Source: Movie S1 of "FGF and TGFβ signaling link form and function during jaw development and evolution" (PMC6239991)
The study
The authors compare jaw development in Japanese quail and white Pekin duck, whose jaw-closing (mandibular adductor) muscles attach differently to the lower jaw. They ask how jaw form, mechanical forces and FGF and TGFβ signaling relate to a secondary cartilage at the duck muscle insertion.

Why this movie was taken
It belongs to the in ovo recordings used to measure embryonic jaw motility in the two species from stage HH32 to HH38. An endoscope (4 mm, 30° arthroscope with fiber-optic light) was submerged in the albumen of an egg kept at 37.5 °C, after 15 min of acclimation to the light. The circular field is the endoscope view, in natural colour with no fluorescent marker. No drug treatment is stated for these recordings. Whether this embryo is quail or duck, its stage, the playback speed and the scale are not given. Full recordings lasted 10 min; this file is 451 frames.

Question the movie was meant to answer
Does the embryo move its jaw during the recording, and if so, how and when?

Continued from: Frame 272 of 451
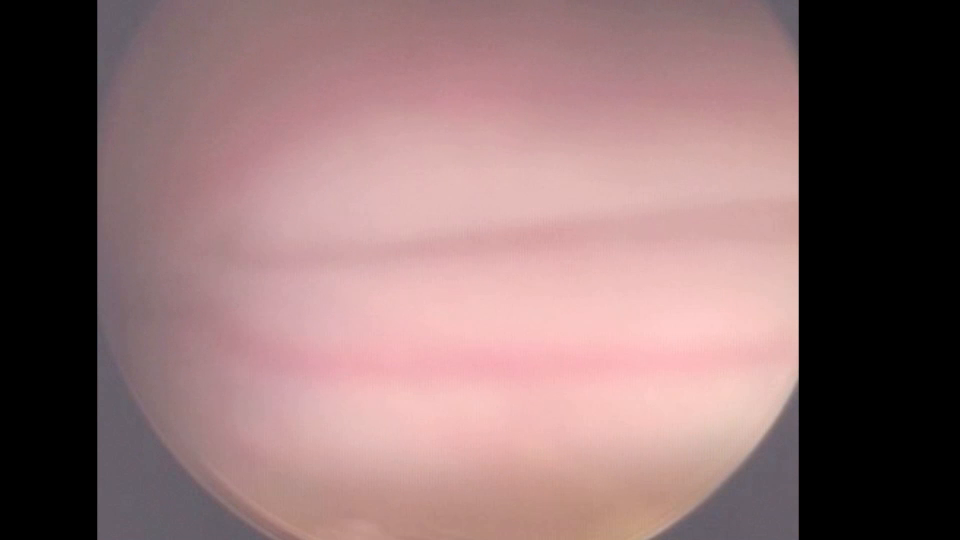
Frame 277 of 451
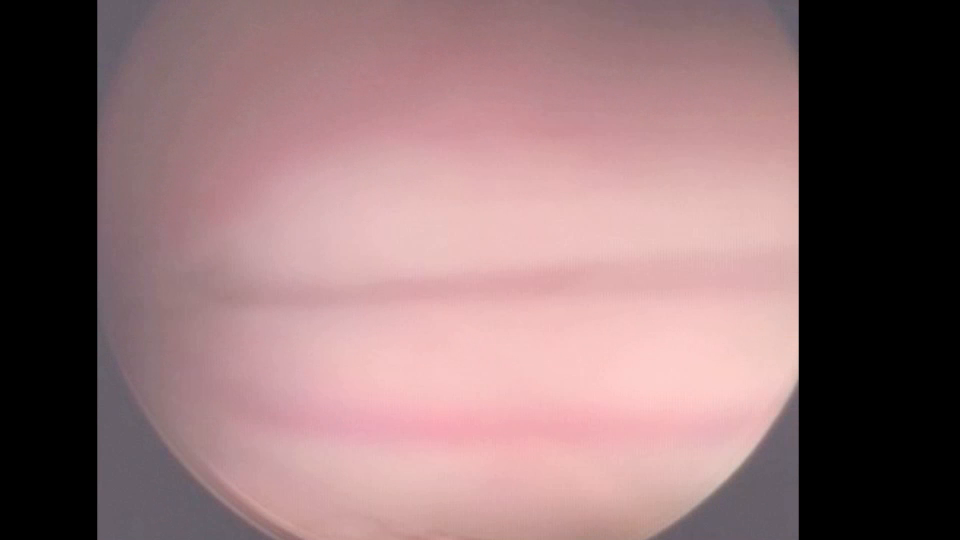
The embryo's head keeps sinking, but its jaws stay in the same slight gape, so this is mainly head or whole-body movement rather than a jaw stroke. Both jaws and the mouth corner drop together quickly, nearly stop, then drop again. The gap toward the beak tip widens and narrows by only a little and ends about as wide as it began.

In the last drop, both jaws descend more toward the beak tip than at the mouth corner, flattening the cleft. The upper jaw joins this tilt, so the head is probably pitching beak-down, perhaps through neck flexion. The lower jaw drops slightly more, but its flank also broadens, so roll or approach could explain the difference.

The probable yolk sac leaves the view as the head sinks, so shared movement of the egg contents or the endoscope remains possible. The unchanged gape fits a jaw near rest, with no evidence of a fresh adductor or strong depressor burst, and little change in loading at the adductor insertion.

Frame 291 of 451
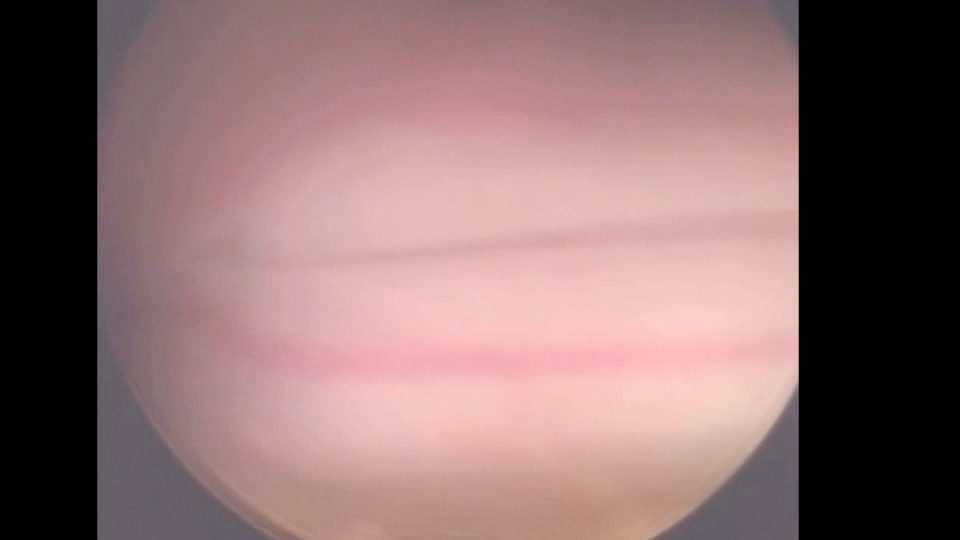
The embryo reverses its beak-down head dip, and its jaws partly close late in the return. Both jaws and the mouth corner first sink quickly and level out, hold briefly, then rise more slowly and steadily past where they began, tilting the beak back up. The gape stays nearly constant through most of this, so a neck or trunk burst followed by relaxation or recoil is plausible. Yellow tissue, probably yolk sac, returns beneath the head, so passive rocking or endoscope movement remains possible.

In the last part of the rise, the lower jaw gains on the upper and the cleft thins, becoming a faint line near the mouth corner while a small notch persists at its end, as in the early closures. The gap remains open toward the beak tip. The lower flank narrows too, so roll probably exaggerates this closure. A weak adductor contraction, briefly loading its insertion, would fit, but so would recoil.

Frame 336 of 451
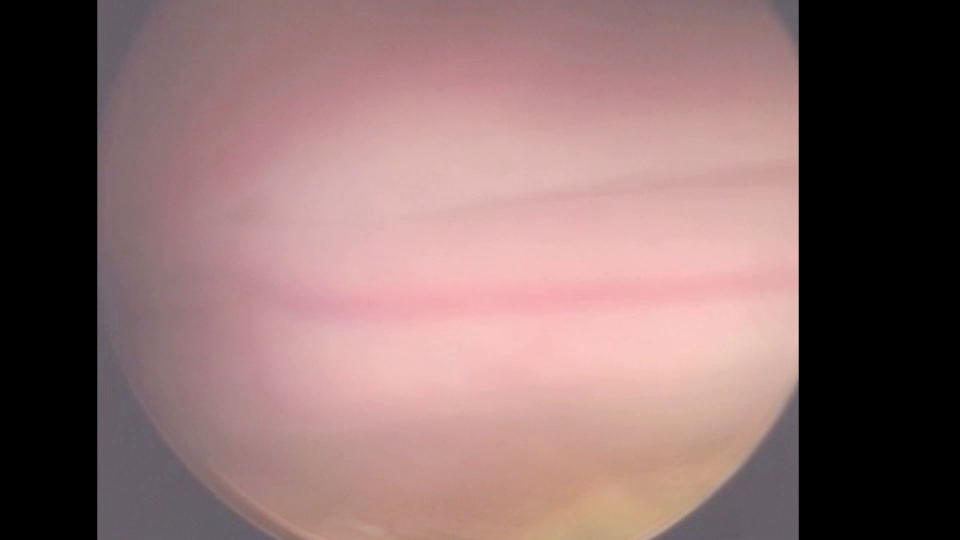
The embryo mostly moves its whole head up, while its jaws close further near the mouth corner but stay apart toward the beak tip. Both jaws first rise slightly, dip together, then climb quickly, hold briefly and rise a little more. The upper jaw and mouth corner join each step, and the beak tilts up further, so neck or trunk bursts are plausible. The probable yolk sac becomes more exposed beneath the head, but passive rocking or endoscope movement remains possible.

During the quick climb, the cleft fades along the stretch nearest the mouth corner, faintly returns during the hold, then fades again. Lips meeting first nearest the hinge would fit weak adductor contractions, with brief loading at its insertion. However, the lower flank also narrows while the upper hardly changes, and the gap toward the tip stays about as wide, so a roll could hide the cleft. I see no clear separate jaw stroke here, and no second wide gape.

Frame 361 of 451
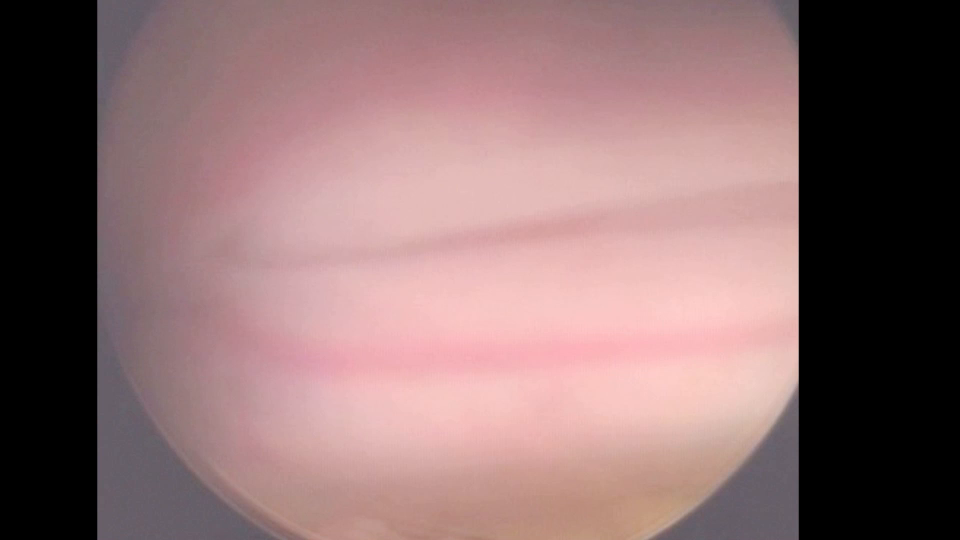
The embryo reverses its head lift, and its jaws part again into a slight gape. Both jaws first rise a little further as the cleft becomes very faint. They settle slightly and hold, then drop together. In this final descent the lower jaw's edge falls somewhat farther than the upper jaw's, by roughly a quarter to a half, so the cleft widens toward the beak tip and again runs as a continuous line almost to the mouth corner.

The unequal drop supports a little rotation at the jaw joint, but most of the descent is shared: the mouth corner sinks too and the lower flank broadens, so roll or approach probably exaggerates the opening. The probable yolk sac largely leaves the view, so shared egg or endoscope movement remains possible.

As the gape stays far smaller than the earlier wide one, adductor relaxation with recoil toward rest would suffice. That would reduce active tension at its insertion, though a weak depressor burst is possible.

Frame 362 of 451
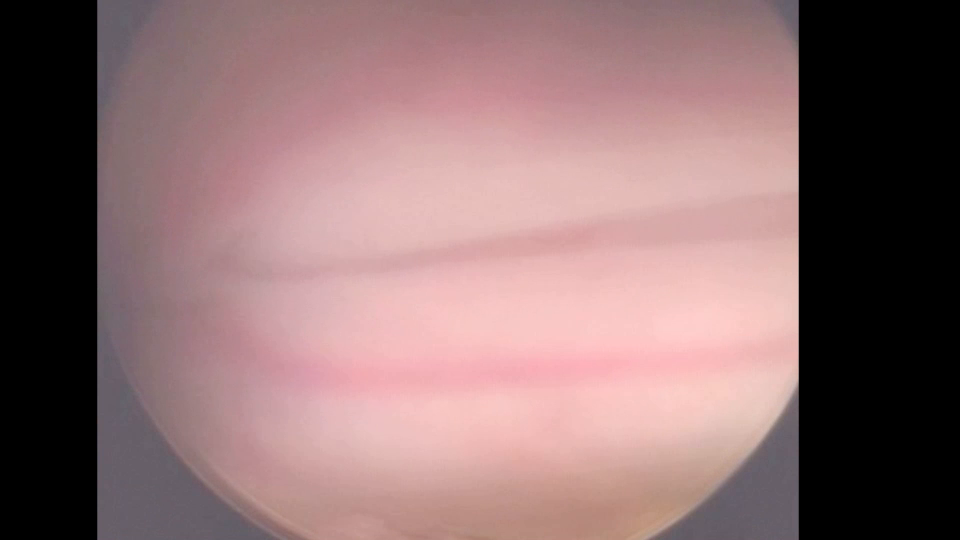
The embryo's lower jaw is still dropping from the last interval, and the slight gape widens a little more. In this single frame step the lower jaw and its red band fall clearly, while the upper jaw's edge descends less, especially toward the beak tip. The wedge between them therefore grows modestly there, while near the mouth corner the cleft simply moves down and stays slender. That pattern continues to support a small rotation at the jaw joint, superimposed on a head shift that also carries the mouth corner down.

The opening has not stalled at the slight gape reached a frame ago, so a weak depressor burst becomes somewhat more plausible, but adductor relaxation with recoil toward rest still suffices. The gape remains far smaller than the earlier wide one, so any passive stretch at the adductor insertion is probably slight. One step cannot show whether this is the start of another large opening.

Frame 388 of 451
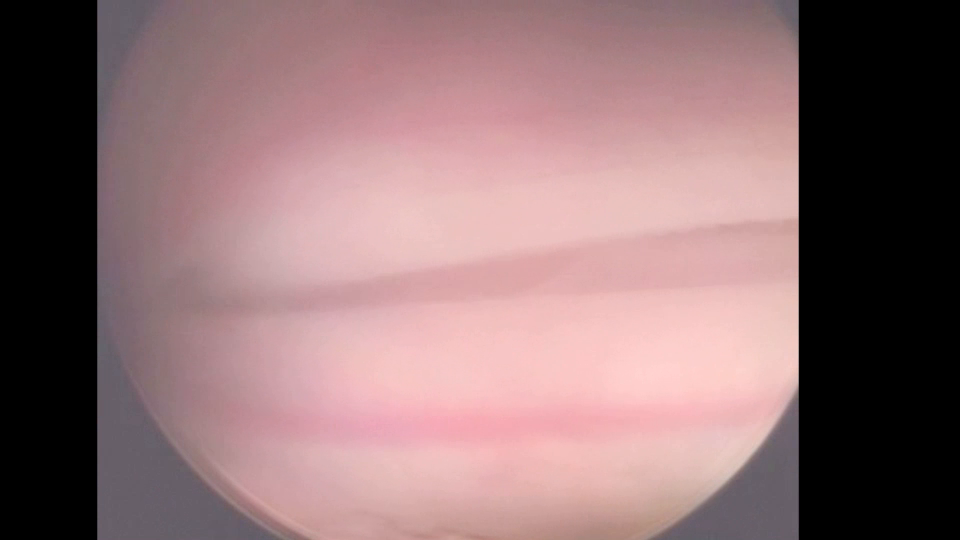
The embryo extends the slight gape into a clear second opening, then holds it. The lower jaw drops quickly, slows, drops again and settles, staying nearly still at the end. The upper jaw sinks by only about half as much, so the cleft widens along its length, now including the stretch nearest the mouth corner. An inner surface with an oblique edge also becomes better exposed, as in the first wide gape.

The upper jaw and mouth corner descend too, the corner shifts back, and the lower flank broadens, so roll or approach probably exaggerates the opening. The probable yolk sac recedes from view, leaving shared movement possible.

Two steps followed by a hold beyond the recent slight gape make successive depressor bursts more plausible than recoil alone, perhaps with neck or trunk activity. The adductor would lengthen, moderately raising passive tension at its insertion; whether it is active remains unknown.

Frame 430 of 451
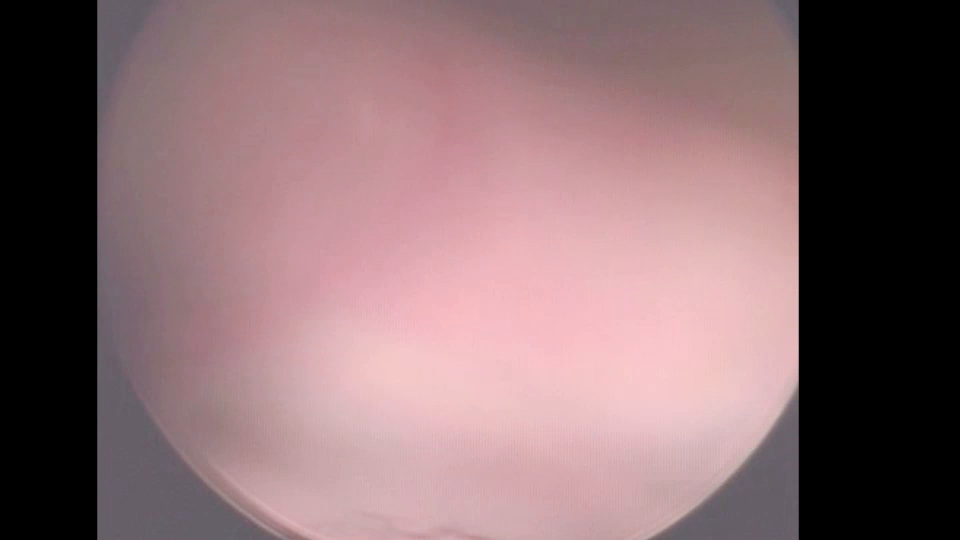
The embryo repeats small jaw strokes, then drops its whole head far enough to take the mouth largely out of clear view. The gape first narrows slightly, then widens as the lower jaw drops about twice as far as the upper. It then narrows to about half as the lower jaw rises while the upper sinks slightly, and reopens as the lower jaw drops with the upper nearly still. These opposed or unequal movements support hinge rotation. A final rise of both jaws narrows the gape again, without full closure.

Alternating adductor and depressor bursts are plausible, so the adductor insertion would be loaded and stretched by turns, though recoil could supply some strokes.

In the last few frames both jaws and the cleft between them sink together, frame by frame, blurring as they go and bringing tissue above the upper jaw into view. The head has therefore dropped and probably rolled as a unit, with nothing crossing in front of it. A strong neck or trunk burst fits, though endoscope movement remains possible. The cleft ends as a faint dark line, so jaw state cannot be judged there.

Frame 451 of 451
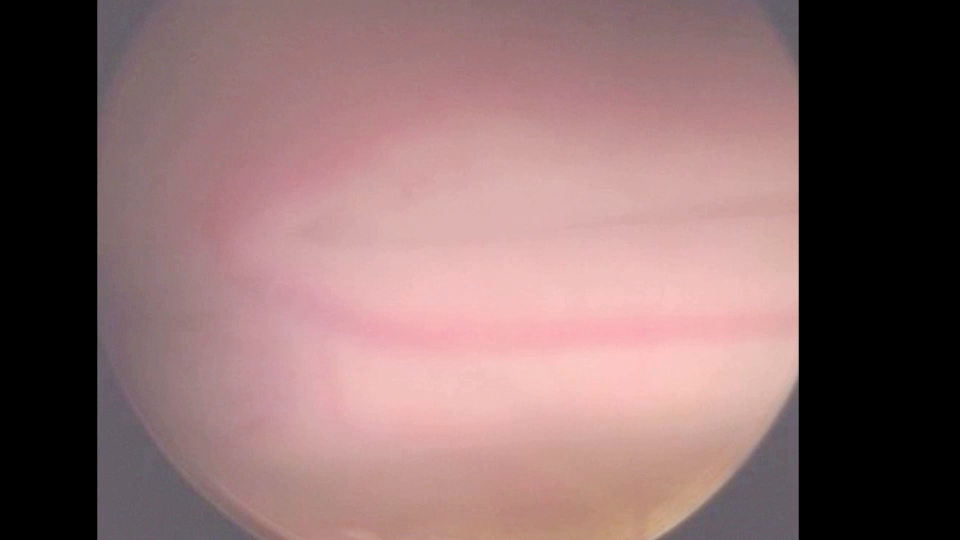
The embryo recovers from its large head drop, and its jaws close almost completely as the head returns. The head first sinks slightly further, exposing a rounded bulge above and behind the upper jaw, possibly the eye. It then rises, fastest in the middle, and slows. The mouth corner and cleft return to view as one unit, as expected for a head drop and roll rather than a jaw stroke. A neck or trunk burst followed by recoil fits, though egg or endoscope movement remains possible.

During the rise the cleft thins and fades along its middle, while the notch at the mouth corner persists. A late adductor contraction, briefly loading its insertion, is plausible, but both jaw flanks narrow, so roll could hide part of the gap.

Overall, this embryo moves its jaw intermittently: small strokes, one long wide gape reached through repeated partial reclosures, and a second smaller one, often alongside head movement. Species and muscle forces remain undetermined.

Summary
In this embryo, bursts in cranial motor neurons probably drive two opposed muscle actions: depressors open the lower jaw, and the mandibular adductor closes it and loads its insertion. The jaw began slightly open (frame 1). After a whole-head jerk (27–31), two small closures followed (about 43–49 and 60–65), then another jerk and further head movements with little hinge motion (73–129). The head then dropped as the jaw opened into a wide gape, not smoothly but with repeated partial reclosures (about 141–176), and held it to about 219. It closed in steps with pauses (219–265), nearly meeting the upper jaw before relaxing to a slight gape (272). Head movements dominated until about 336, with partial closure. A second gape, about a quarter as wide, opened and held (354–388), small strokes followed, and a large head drop and recovery ended with near-complete closure (425–451). Opening probably stretched the adductor, whereas active closure would have pulled on its insertion. The insertion was therefore probably loaded intermittently, but muscle activity, force and any FGF or TGFβ response are not visible.

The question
Yes, the embryo moves its jaw, and on that point the answer is clear. The lower jaw repeatedly moves while the upper jaw's border stays almost still: a small stroke at 60–73, partial reclosures at 146–149, 160–163 and 173–176, a quick opening at 155–158, and closure at 219–239 and 253–262. Frames 137 and 239 show the wedge-shaped gap, and 46 and 451 the nearly closed state. How and when are only partly answered. Motion is intermittent, mixing brief strokes with held gapes, but head roll distorts gape size, the end of the beak is out of view, and playback speed is unknown, so true frequency and amplitude are not measurable. The endoscope's field edge also shifts during about 185–200 and 247–258, so some shared movement there is probably instrumental. One embryo of unknown species and stage cannot support a quail–duck comparison.

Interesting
First, the wide gape builds up rhythmically. The lower jaw opens, springs partly back and opens further, with reclosures near frames 141, 149, 163, 169 and 176 and a faint one at 155, so about every six to eight frames; the clearest narrows the gape by a third with the upper jaw still. The later closure also pauses and restarts. This could mean depressor and adductor bursts alternating, so that the insertion is pulled even while the mouth opens, or depressor pulses with recoil between. I am fairly sure of the strokes, moderately sure of the regularity, as there are few cycles, and unsure of the muscles. Electromyography of both muscles, or comparing strokes before and after paralysis, would separate contraction from recoil.

Second, jaw strokes often accompany head movement (131–158, 354–451), yet large head jerks also occur with little gape change (77–81, 277–283). Jaw and neck motor circuits may be partly coupled. In chick, discharge shared by hindbrain and spinal cord fades after about day 8 (PMC4981603), so the answer may depend on stage. I am moderately sure of the pattern, less of the cause, since egg or endoscope motion could contribute. Simultaneous jaw and neck electromyography, with a fixed reference marker, would test it.

Third, the mouth corner blunts during wide opening and sharpens on closure (137–236), so its soft tissue may stretch and resist gaping. The shape change is fairly clear; its mechanical importance is a guess, and roll contributes. Surface-marker strain mapping and small corner incisions could test it.

